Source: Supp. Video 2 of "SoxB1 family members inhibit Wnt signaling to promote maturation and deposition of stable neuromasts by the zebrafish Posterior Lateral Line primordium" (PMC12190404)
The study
The authors use morpholinos (MO) and mutants to test what Sox1a, Sox2 and Sox3 do in the primordium, a cluster of about 140 cells that migrates under the skin from near the ear to the tail tip, forming and depositing sensory organs called neuromasts.

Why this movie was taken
To follow Wnt activity in live embryos. Top: control MO. Bottom: sox2 MO1 plus sox3 MO, to knock down Sox2 and Sox3. Embryos are Tg(6xtcf:lef1-miniP:d2egfp);Tg(cldnb:lyn-mscarlet). Warm colours: high Wnt reporter (d2EGFP); purple: low. Inverted grey: cell membranes (lyn-mScarlet). Spinning-disk confocal, 20x, projected and stitched; the stage was shifted by hand during imaging. About 24 to 40 hours post-fertilisation; clock 00:00 to 16:15 (apparently h:min), about 15 min per frame. Scale not given.

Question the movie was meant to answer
How do Wnt reporter signal, primordium migration and neuromast deposition compare between control and sox2/sox3 MO embryos over time?

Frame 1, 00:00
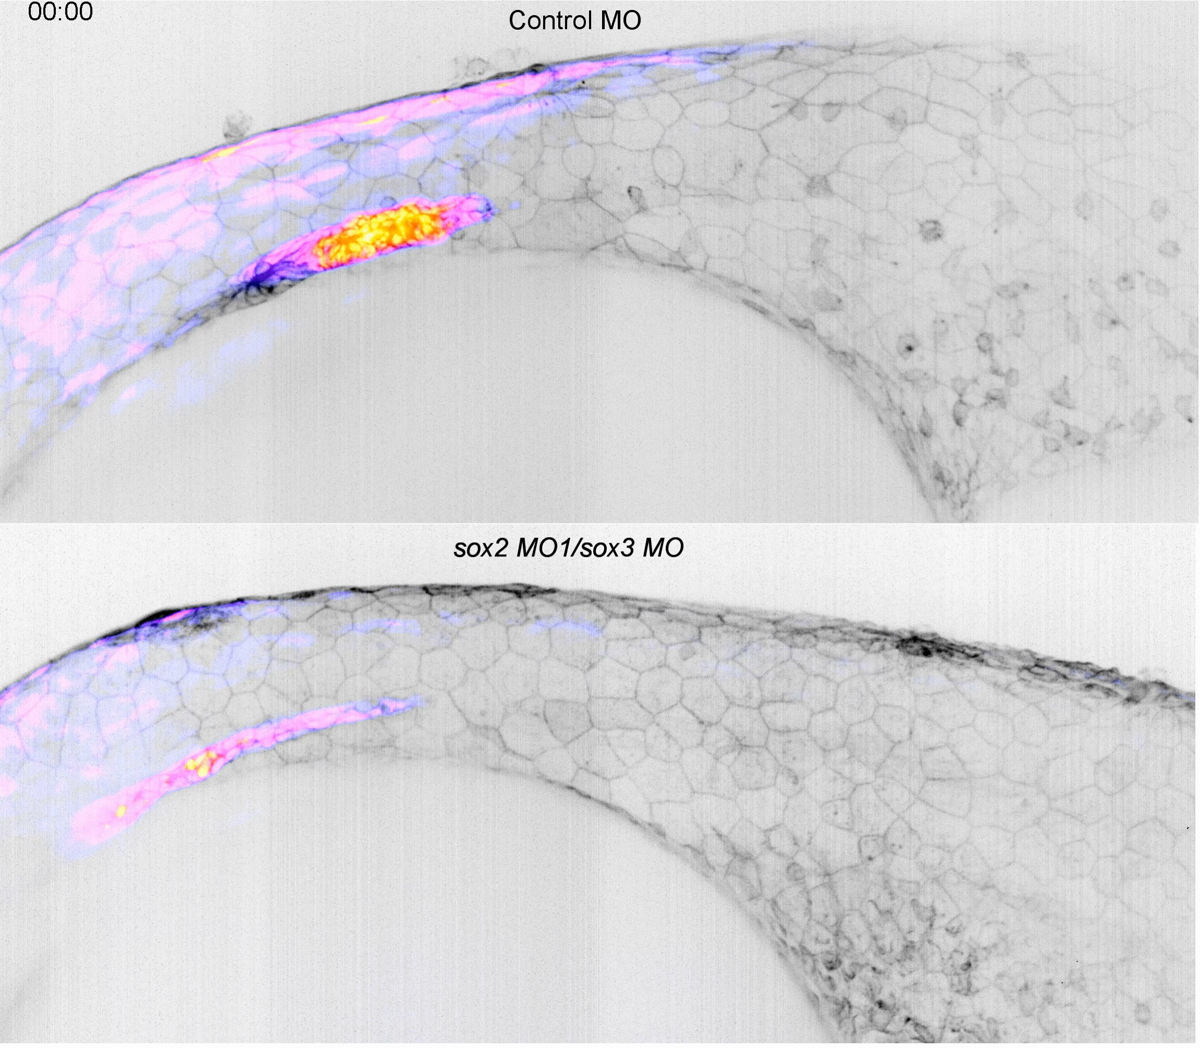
The posterior lateral line primordium is a cohesive cell cluster crawling toward the tail, between skin (the large polygonal cells) and trunk muscle, just above the yolk. From other work, its cells follow Cxcl12a: Cxcr4b senses it at the front, while Ackr3b clears it at the rear, so the cluster makes its own gradient. Wnt activity in leading cells maintains the progenitor zone and induces Fgf ligands. Fgf signalling behind organises cells into apically constricted rosettes, which are deposited as neuromasts. The knockdown asks whether Sox2 and Sox3 help set this Wnt pattern, and with it migration and deposition. Because d2EGFP takes time to mature and decay, the reporter lags behind Wnt activity.

The two primordia already differ. The control is compact and broad, with strong reporter through its leading and central body, weaker signal at the narrow tip, and a fall toward the trailing end, where membranes converge as if in a rosette. The sox2/sox3 MO primordium is thin and stretched, with mostly modest reporter and a few brighter cells toward its rear, so the front-high pattern is missing. Its tip lies at a roughly similar trunk level. Reduced Wnt activity, fewer cells, delayed development or morpholino toxicity could all contribute; one frame cannot separate them.

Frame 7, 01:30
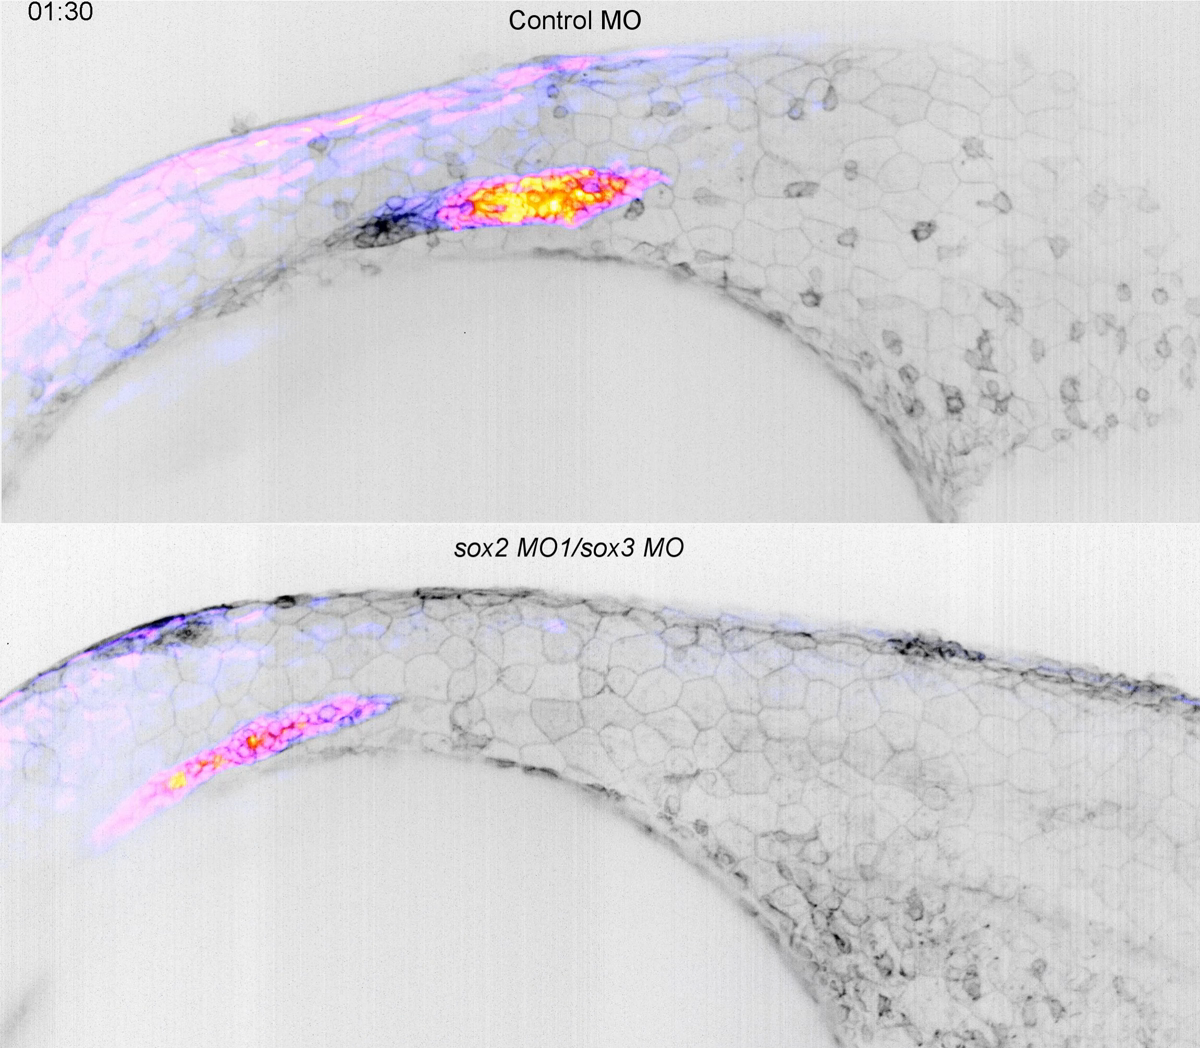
The control primordium is migrating steadily, while the sox2/sox3 MO primordium makes no net progress. In 90 minutes the control tip advances by about two-thirds of the cluster's length. Its rear follows more slowly, so the cluster lengthens as the trailing rosette lags. This rosette is now nearly free of Wnt reporter, and its membranes converge on a tight focus, fitting apical constriction in a maturing organ that is still attached. Strong reporter now extends closer to the tip.

The sox2/sox3 MO tip instead slips back slightly while the rear edges forward, making the cluster shorter and thicker. Its cells still cohere and retain patchy reporter, so some Wnt activity is present without effective advance. Traction or chemokine-guided polarity at the front may be failing, but delayed development also remains possible. This embryo's surrounding trunk reporter is dimmer too, so the dimmer primordium may partly reflect an embryo-wide difference; the flatter front-to-rear pattern is the safer comparison.

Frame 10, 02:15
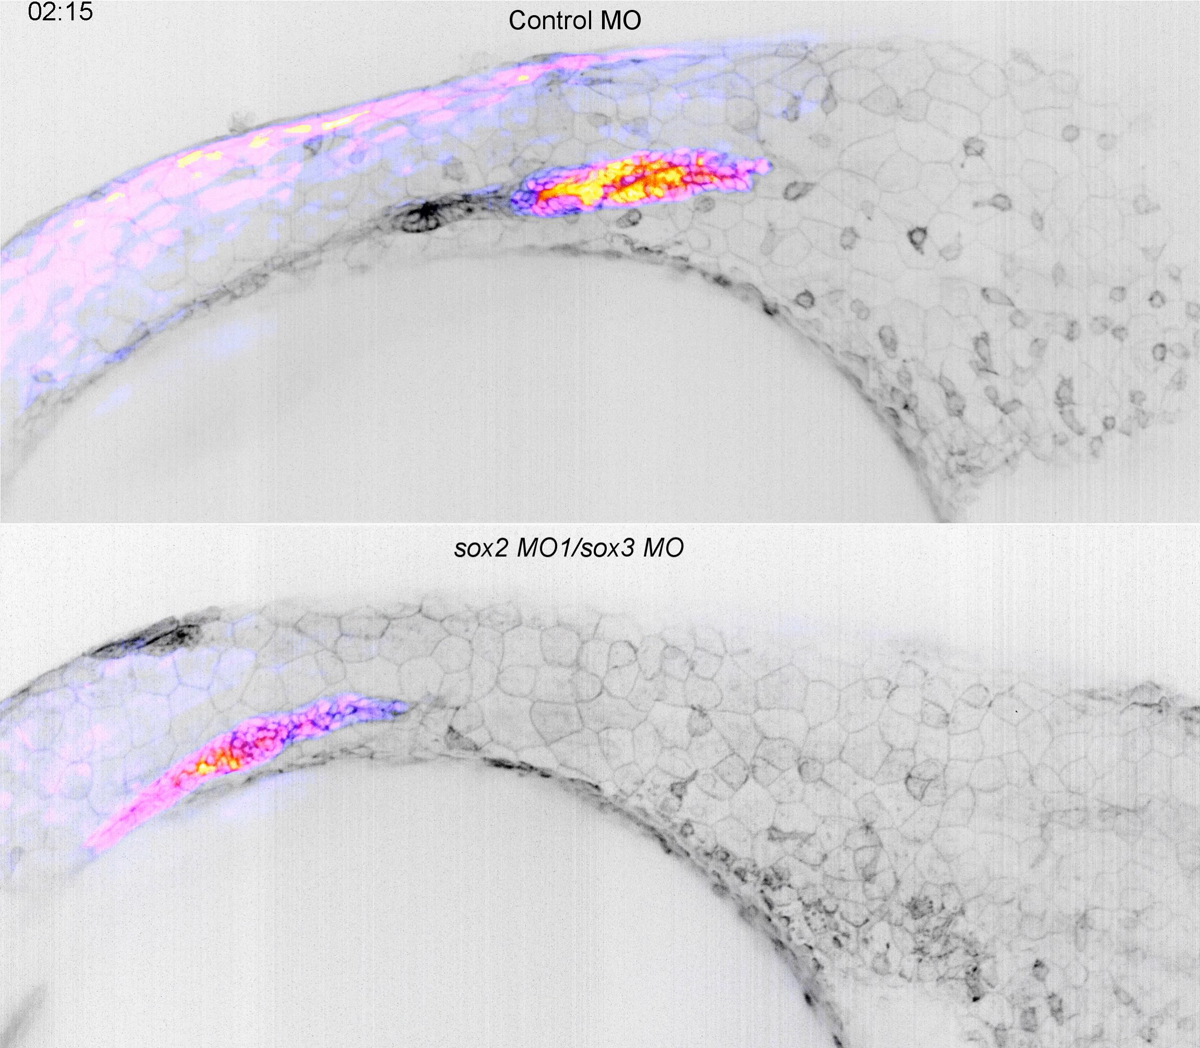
The control primordium is beginning to leave its trailing rosette behind: the tip advances at roughly twice the rosette's speed, and the cells between them have drawn out into a thin neck. The rosette keeps its tight membrane focus, has essentially no Wnt reporter, and is still creeping tailward, so it is not yet deposited. From other work, Fgf-dependent rosette cells slow down as they mature, and the neck cells may become interneuromast cells. The main body keeps strong reporter, ending fairly abruptly at the neck.

The sox2/sox3 MO primordium still barely advances and shows no separating rosette. The authors' close-up of this embryo does circle a tiny membrane focus in its trailing strand from 02:00, so cells there may be trying to constrict, but reporter has not fallen around it. Its leading cells now carry weaker reporter than those in the middle and rear, so the gradient is becoming inverted relative to the control. That would fit failing Wnt maintenance in the front progenitor zone. However, d2EGFP persists for a couple of hours, and this embryo's view shifted around 02:00, so some dimming and apparent thickening may come from the changed angle.

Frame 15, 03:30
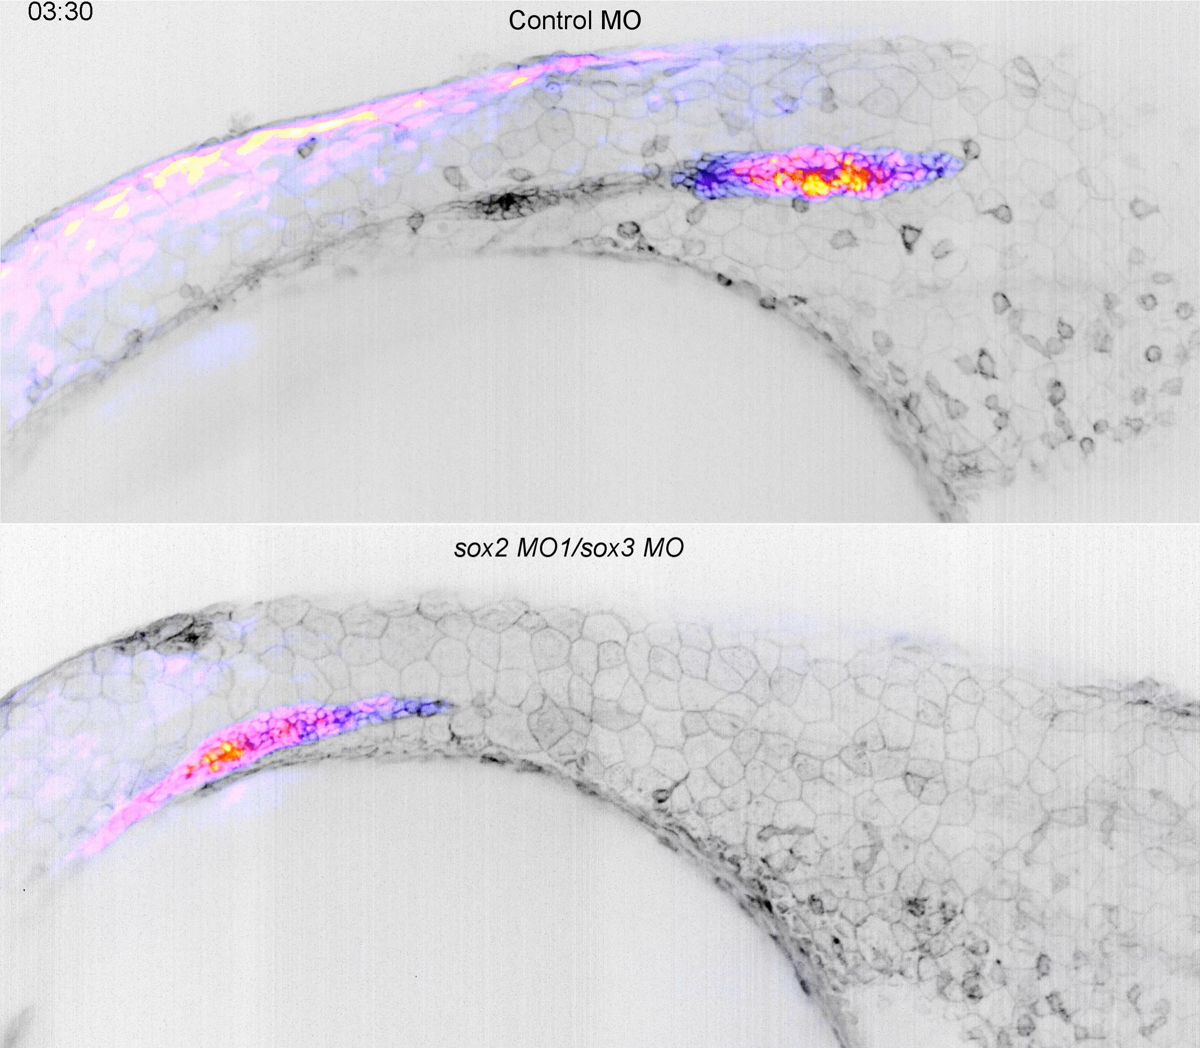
The control primordium is paying out its first rosette while preparing the next. The tip advances steadily, but the rosette still creeps tailward at just under half that speed, so the cells between them are stretched into a longer, thinner strand and deposition is not complete. The rear of the main body has lost much of its Wnt reporter, and the strongest signal is now confined to its middle. Because d2EGFP lags, Wnt activity in these rear cells probably fell earlier, fitting the switch from progenitor state to Fgf-driven rosette formation. Their membranes already gather toward a dense spot, probably the next organ's focus.

The sox2/sox3 MO tip stretched forward as a thin point until about 03:00, then partly withdrew, while the brighter cells behind stayed put. The front can extend but does not pull the body along, suggesting poor traction or unstable polarity. In the trailing strand, the authors' close-up circles two tiny membrane foci from 02:45, and the rear one is no longer marked after 03:15. If these are attempted rosettes, they are far smaller than the control's and still carry reporter. The inverted reporter pattern persists in a now steady view, so the angle change alone is an unlikely explanation.

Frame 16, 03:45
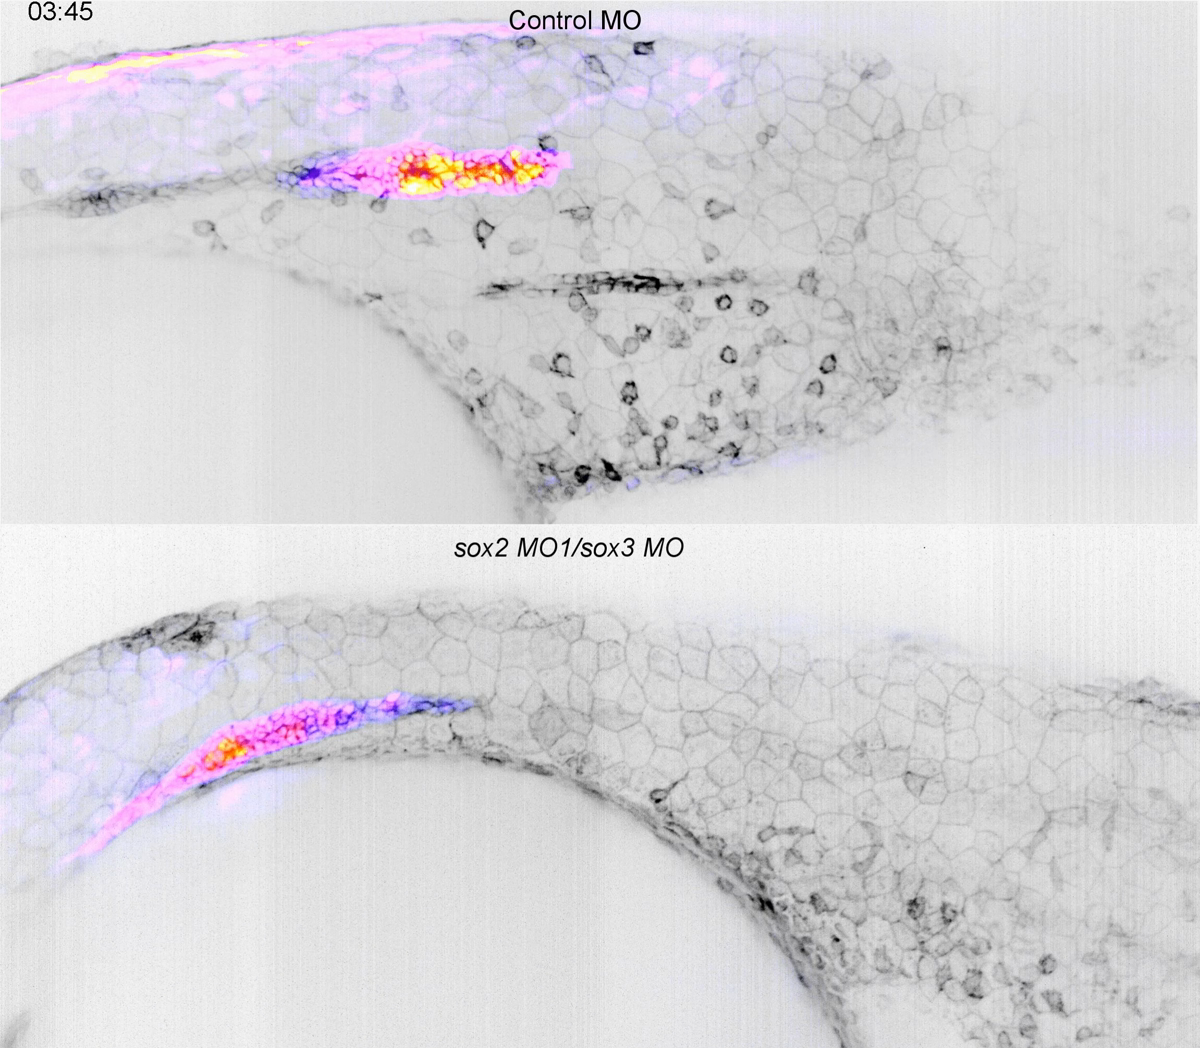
The control primordium keeps migrating. Measured against individual skin cells, its tip moves tailward roughly twice as far as the first rosette, so the strand still lengthens and the organ is not yet parked. The leading cells now carry strong Wnt reporter nearly to the tip, but this probably does not mean that Wnt switched on within 15 minutes, because d2EGFP would rise more slowly. The embryo was repositioned, and a long membrane-rich cord at the top of the yolk extension, probably the pronephric duct, also became conspicuous, so deeper tissue is probably better sampled. My 03:30 statement that the strongest signal was confined to the middle may therefore have underestimated the front. The low-reporter rear persists, supporting a real drop there.

The sox2/sox3 MO tip extends again as a thin, reporter-poor point while its brightest cells stay in place. Renewed extension after the earlier withdrawal fits a front that can protrude but does not pull its followers along.

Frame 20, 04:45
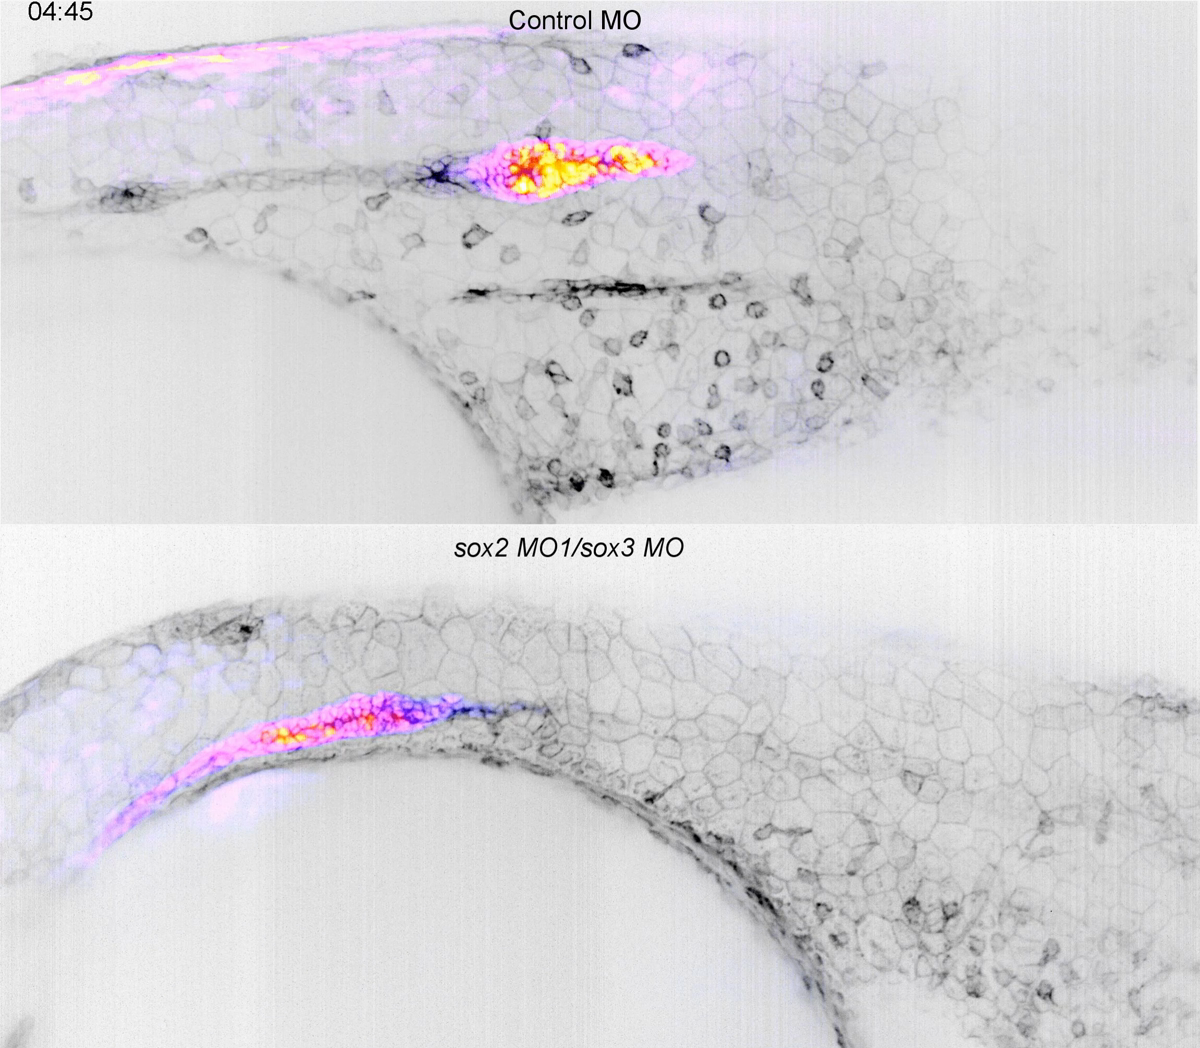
The control primordium keeps migrating and now carries a clear second rosette at its rear. Membranes there have drawn into a tight focus, with almost no Wnt reporter around it, which supports the organ suspected at 03:30. This rosette travels about as fast as the tip, so it is not yet being deposited. The first rosette now creeps at only about a quarter of the tip's speed, lengthening the strand of probable interneuromast cells. Strong reporter persists through the body ahead, fitting a Wnt-active zone beside maturing, Wnt-low cells.

The sox2/sox3 MO primordium has begun to move. Its brightest cells advance tailward at about half to two-thirds of the control's pace, while the tip hesitates around 04:15, then extends as a thin, reporter-poor strand. My earlier reading that the front fails to carry its followers no longer holds. The rear stays behind, so the cluster stretches. No rosette like the control's forms; the authors' close-up marks only a tiny focus just behind the brightest cells, where reporter is still present. From other work, tension along the primordium opposes rosette formation (PMC12190344), so this stretching may itself hinder organ assembly. Migration is therefore slow and poorly coordinated rather than absent; delay remains possible.

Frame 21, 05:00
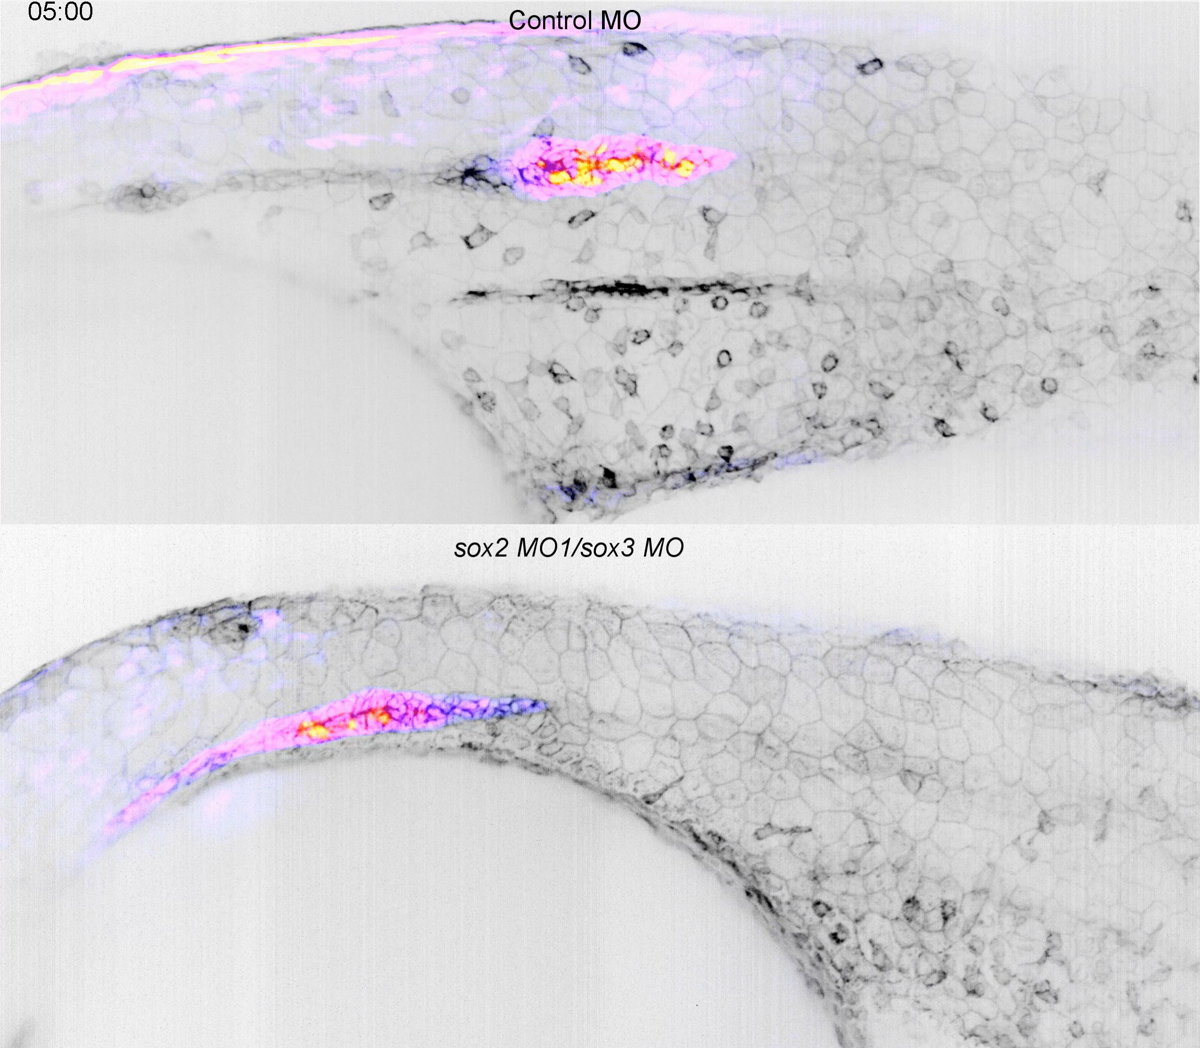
The control primordium keeps migrating at a steady pace while its second rosette probably starts to slow. Against the stationary small round skin cells, probably ionocytes, the rosette's membrane focus covers about four-fifths of the tip's distance, a small lag that needs later frames to confirm. The first rosette still creeps at roughly a third of the tip's speed, so it is not yet parked. The body's reporter looks weaker, but membranes at the fin-fold edge sharpen and the yolk edge fades, so changed depth sampling is likelier than Wnt loss within 15 minutes. The boundary between low-reporter rosette and Wnt-active body persists.

In the sox2/sox3 MO primordium, the followers catch up with the front. The brighter cells move tailward while the tip holds position, and the thin leading strand thickens. Cells probably flow or are pulled into the extended tip, so its protrusion and the body's advance alternate. Reporter remains weakest at the front, and there is still no compact, reporter-free rosette like the control's.

